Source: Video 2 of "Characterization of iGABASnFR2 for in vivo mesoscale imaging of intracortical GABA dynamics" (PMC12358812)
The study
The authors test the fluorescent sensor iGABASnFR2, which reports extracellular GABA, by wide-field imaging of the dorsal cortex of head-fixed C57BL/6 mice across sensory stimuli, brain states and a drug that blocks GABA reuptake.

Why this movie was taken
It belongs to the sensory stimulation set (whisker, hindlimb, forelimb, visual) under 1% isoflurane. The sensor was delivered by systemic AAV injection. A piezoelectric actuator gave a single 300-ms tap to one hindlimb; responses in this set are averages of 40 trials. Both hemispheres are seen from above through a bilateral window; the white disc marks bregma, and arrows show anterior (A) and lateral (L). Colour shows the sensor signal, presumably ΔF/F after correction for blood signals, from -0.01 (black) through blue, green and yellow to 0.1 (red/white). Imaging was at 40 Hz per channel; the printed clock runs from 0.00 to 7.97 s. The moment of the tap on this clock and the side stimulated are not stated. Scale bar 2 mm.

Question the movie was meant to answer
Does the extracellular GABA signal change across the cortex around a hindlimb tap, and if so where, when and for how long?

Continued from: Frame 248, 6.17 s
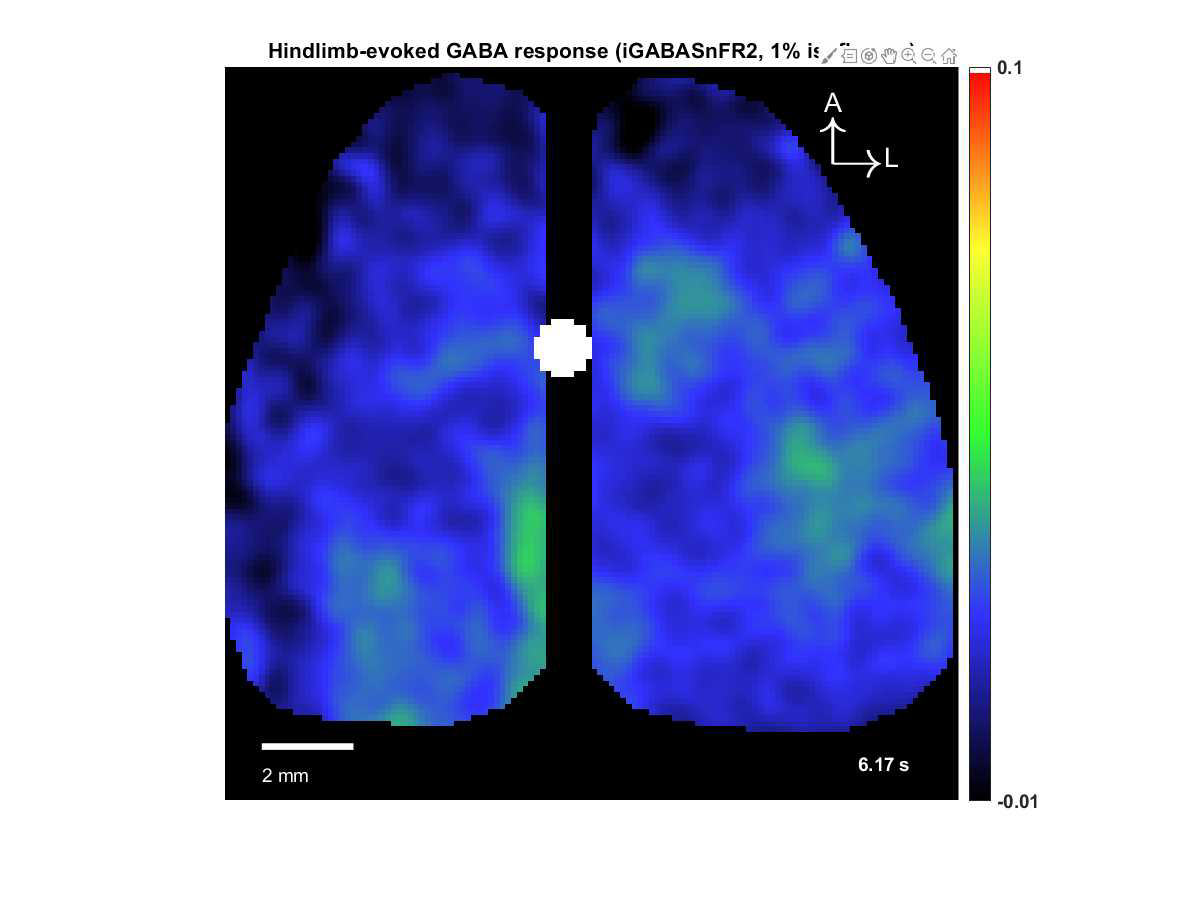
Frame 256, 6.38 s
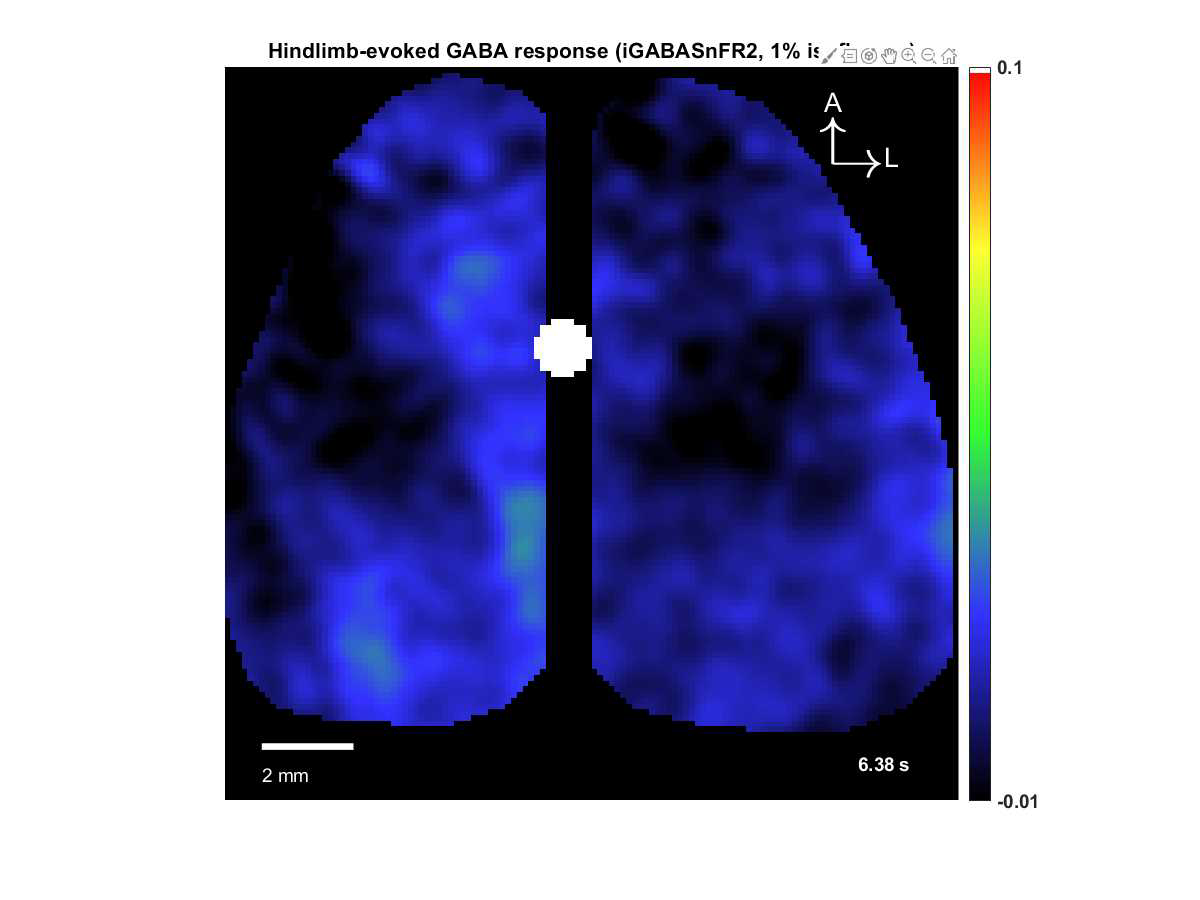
The cortex loses sensor signal again, with no new hindlimb response. The decline is fastest between 6.20 and 6.25 s, when the right frontal and lateral patches fade and left lateral sensorimotor cortex sinks to the floor. After 6.30 s the hemispheres diverge: left medial cortex partly recovers, while right cortex lateral and posterior to bregma falls to the floor by 6.38 s. A single shared offset cannot explain opposite changes. Local differences in interneuron release could, but so could uneven blood correction or noise left after averaging.

A strip of left medial posterior cortex, probably retrosplenial, outlasts its surroundings but weakens from about 0.04 to 0.025. Sustained local GABA release is possible, though its fixed place beside the midline also suits a signal from large vessels there.

My statement that the undershoot had largely lifted was premature: central cortex on both sides is again partly at the floor, including around the right hindlimb area. Since similar lows preceded the tap, this need not be a renewed undershoot.

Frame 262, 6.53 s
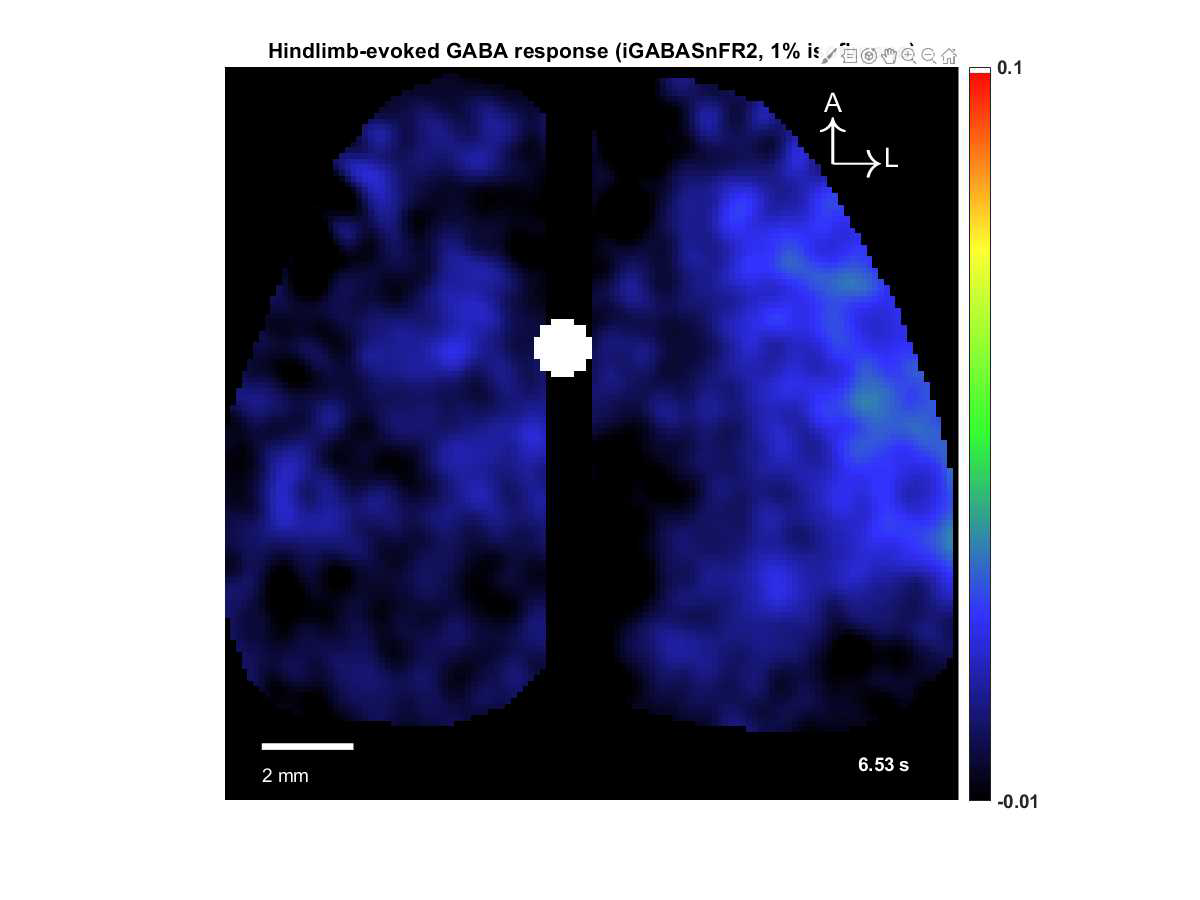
The cortex shifts its weak sensor signal from left medial to right lateral areas, with no new hindlimb response. Left medial and posterior cortex fades first, mostly by 6.45 s. Right lateral cortex then climbs steadily, its rise widening from the window edge toward the midline and reaching about 0.025 by 6.53 s, a quarter or less of the tap response. Right medial posterior cortex, probably retrosplenial, meanwhile sinks to the floor.

Interneurons recruited by a spontaneous up state in right lateral sensory cortex could release GABA this way, while uptake clears it on the left. However, such activity should largely average out unless locked to the tap, and a smooth lateral gain with medial loss also suits slight brain movement or uneven blood correction.

The left retrosplenial strip has now faded, so the sustained release I considered at 6.38 s looks unlikely. The right hindlimb area edges above the floor only as part of the broad rise, which again argues against a renewed undershoot.

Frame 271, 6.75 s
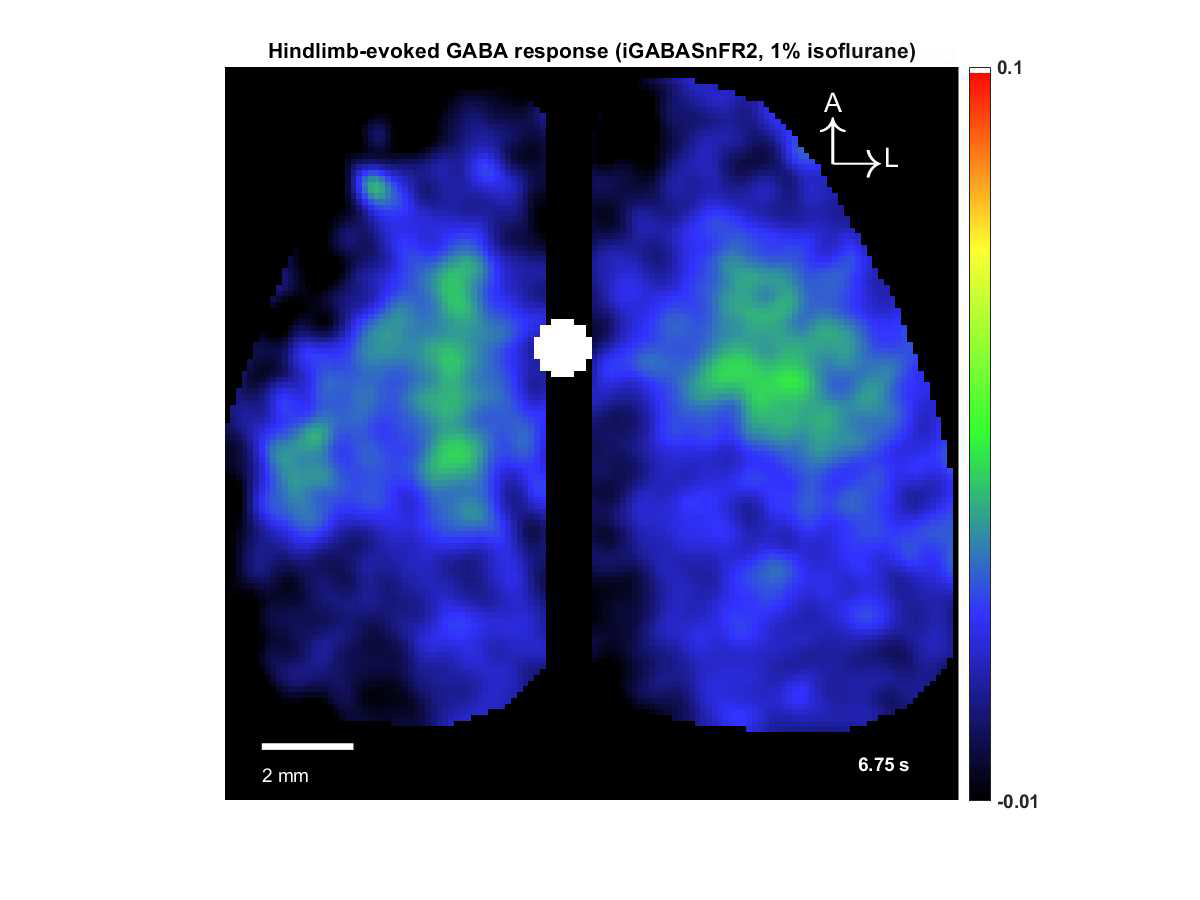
Sensorimotor cortex of both hemispheres possibly enters an episode of synchronised activity, with interneurons releasing GABA faster than it is cleared. Right lateral cortex leads: its patch concentrates near the window edge at 6.60 s, then extends inward by 6.70 s. Left cortex in front of bregma joins from about 6.67 s. The steepest gain comes between 6.70 and 6.75 s, when a left strip running from ahead of to behind bregma and a broad right area lateral to it both reach roughly 0.045, under half the tap response.

This is too fast for blood volume, and left frontolateral cortex falls to the floor meanwhile, so a shared offset cannot explain it. An up state spreading through local and callosal axons is plausible, though no recording of firing shows one. At about 3.8 s after the tap it may be spontaneous, incompletely averaged out, rather than a delayed response; its broad shape does not reproduce the two compact hindlimb foci.

The inward spread and left-sided partner weaken the movement explanation I offered at 6.53 s.

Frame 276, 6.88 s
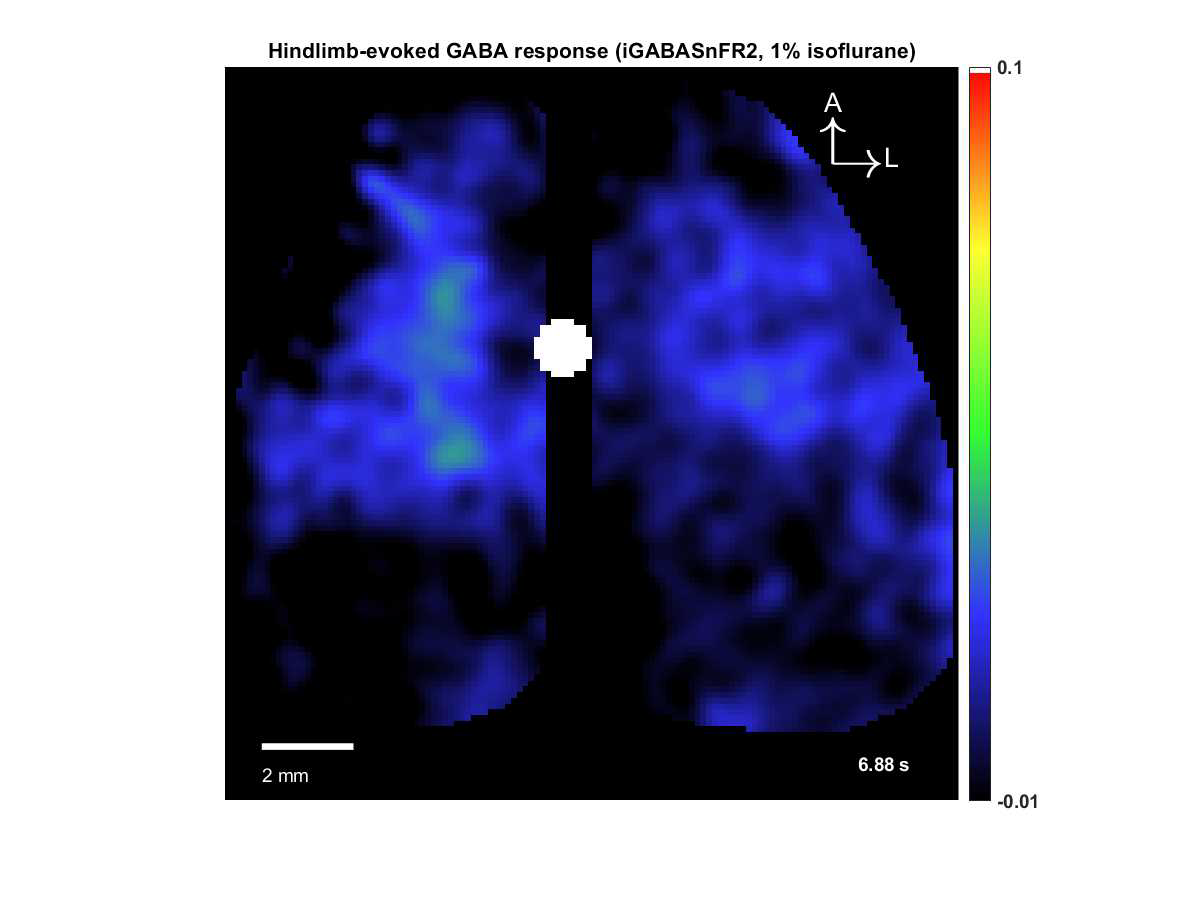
Sensorimotor cortex loses this signal again, probably as release falls below clearance, and the right hemisphere quiets first. Right sensorimotor cortex holds until about 6.78 s and fades by 6.83 s, while left cortex strengthens to about 0.05 at 6.80 s and declines clearly only after 6.83 s. An up state that began on the right and recruited left interneurons later, perhaps through callosal axons, would give this order, with clearance ending it on each side.

The left signal is strongest in a compact focus behind and lateral to bregma, just medial to and behind the left hindlimb response site. That softens my 6.75 s contrast with the tap response, but it is about half as strong or less and has no compact partner on the right, so a delayed response remains unlikely.

Posterior cortex sinks to the floor on the left, and patchily on the right, with the steepest general loss after 6.85 s. A shared baseline drop probably adds to local clearance there. The left frontal spot draws out into a thin oblique line, which suits a vessel better than GABA release.

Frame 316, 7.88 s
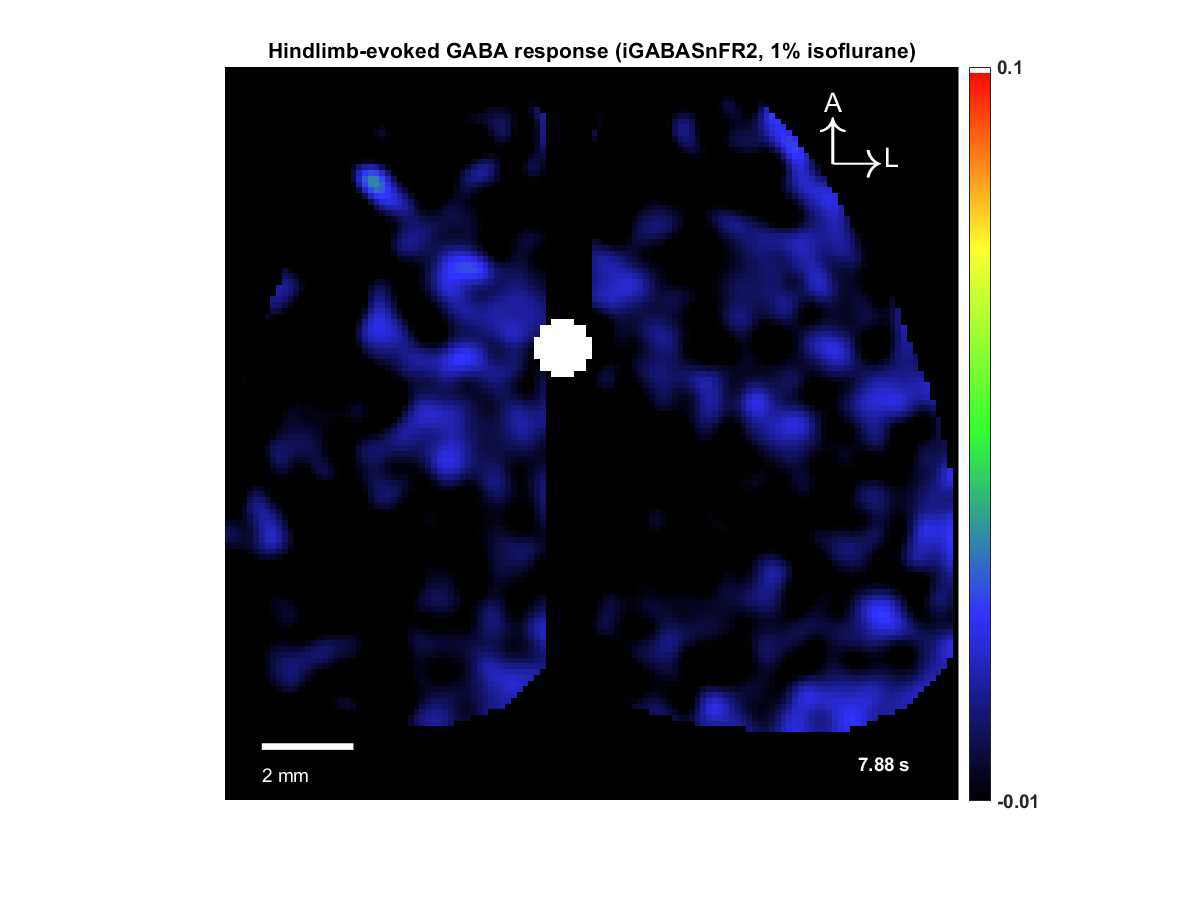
Sensorimotor cortex on both sides goes through another bilateral rise in sensor signal, then returns close to baseline. The previous one first subsides until about 7.05 s, when posterior and much of medial and frontal cortex sit at the floor. By 7.20 s, roughly mirrored areas lateral to bregma reach about 0.05, the left centred on the former hindlimb site and the right lateral to it, extending into posterolateral cortex.

The matching bilateral rise favours an up state, with interneurons recruited on both sides by callosal or thalamic input, over independent local noise. However, it follows the 6.78 s rise by about 0.45 s and weaker rises follow it, so residual breathing rhythm is also possible. It is at most half as strong as the tap response and much broader than the hindlimb foci, so about 4.2 s after the tap it is more likely spontaneous than delayed.

The decline is uneven: right medial posterior cortex is at the floor by 7.38 s, while sensorimotor signal lingers, with a small recovery near 7.70–7.78 s, before breaking into weak patches by 7.88 s. Uptake and reduced release could explain this, with uneven blood correction contributing. The left frontal spot persists throughout, again suggesting a vessel.

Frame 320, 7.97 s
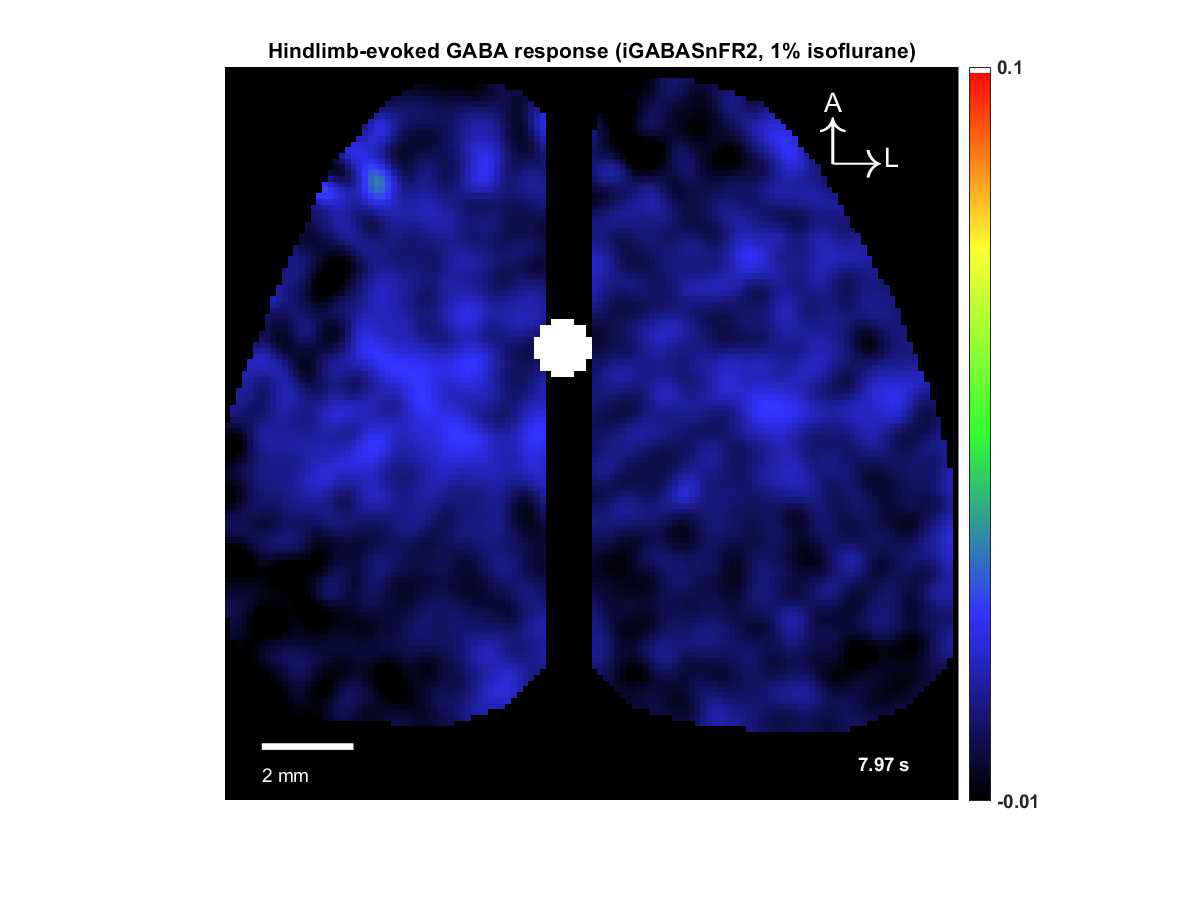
The cortex ends the recording close to its GABA baseline, without another hindlimb response. The sensor signal barely changes until 7.92 s, then lifts above the floor across nearly all of both hemispheres by 7.97 s, staying below 0.01 over most of the cortex and below 0.02 almost everywhere. Left sensorimotor cortex is slightly highest, so the start of another up state with broad interneuron release is possible. However, the left frontal spot fades as everything else rises, so values converge rather than sharing one offset. In the last frames this suggests an edge effect of temporal filtering, the counterpart of the abrupt change at 0.03 s; the ends of the study's forelimb and visual recordings flatten in the same way.

Across the movie, only the paired hindlimb foci, which appear about 75 ms after the tap marked at 2.98 s and last until about 3.50 s, stand out as compact, mirrored rises far above the fluctuations. They support a brief, bilateral GABA rise, earlier and stronger on the right, lasting under half a second before clearance wins. The early dip after it may be a down state, the longer trough remains unexplained, and the later swings are unresolved.

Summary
In hindlimb cortex, touch signals arriving through the thalamus normally excite pyramidal cells and inhibitory interneurons. The interneurons release GABA, and transporters and diffusion clear it; iGABASnFR2 reports the balance outside cells. Until the tap, marked on screen at 2.98 s, the cortex stayed near baseline with weak, shifting fluctuations, including a brief right posterolateral focus at 2.15–2.25 s, probably in lateral visual cortex. GABA then rose steeply in two mirrored foci behind and lateral to bregma, on the right by 3.05 s and on the left about 25 ms later. Both passed 0.1 by 3.17 s and enlarged until 3.30–3.33 s as weaker signal spread to frontal and medial posterior cortex. They had merged into their surroundings by 3.50 s, so release had fallen sharply. The signal then sank below the scale's floor, first around the response sites (3.65–3.83 s), then abruptly across most of the cortex by 3.92 s, with a brief frontal return near 4.05 s. It recovered in uneven steps from 4.5 s. Later swings, notably near 5.45, 6.78 and 7.2 s, were mostly half as strong as the response or less, apart from a few left lateral points at the window edge at 5.45 s, and did not re-form the paired foci. The cortex ended near baseline.

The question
Largely yes. Extracellular GABA appears to rise in the hindlimb areas of both hemispheres, from about 75 ms after the tap mark at 2.98 s, saturating the scale from about 3.13 s on the right and 3.17 s on the left until 3.40 s, and nearly gone at 3.50 s, so lasting under half a second. Baseline frames such as 0.00 and 2.15 s show no comparable paired foci. The stimulated side is not stated; a left-limb tap is inferred because the right focus is earlier and stronger, the order known for the hemisphere opposite the limb (PMC6814845). Latency is only as good as the 25-ms frames, the caption's timing, temporal smoothing and the sensor's own rise. Saturation hides the peak. The low signal at 3.83 s cannot be read securely as a GABA fall, and without sensor or blood controls a GABA-specific signal is assumed.

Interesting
The left focus follows the right by a steady 25 ms at nearly the same rate of rise, yet by 3.40 s the right's above-ceiling area is smaller than the left's. Callosal recruitment, with stronger adaptation on the right, could explain this. Confidence is good in the lag, moderate in the callosal cause and low in the adaptation. Tapping each limb in turn, silencing one hemisphere and using an unsaturated scale would test it.

The undershoot has two phases. The early dip begins around the response foci by 3.65 s. The study's forelimb recording shows a similar bilateral dip, to −0.04, mostly over by 1.1 s after its stimulus, and its whisker recording shows an early dip in these same limb areas rather than at the whisker focus. That is fast for blood flow and fits a down state with silent interneurons. The longer cortex-wide trough could be uncorrected blood absorption, although touch-evoked blood responses are very small under 1% isoflurane (PMC7317444). Confidence is moderate that there are two phases, low in each cause. A GABA-insensitive sensor mutant, reflectance imaging and interneuron recordings would separate these, and reprocessing without temporal filtering would exclude a filter undershoot.

Broad, often bilateral swings occur before and after the response. They could be spontaneous up states, or residual breathing and blood signals. Confidence is low. Single-trial imaging with field-potential recording, sham taps and a reuptake blocker, which should prolong true GABA transients, would test this.

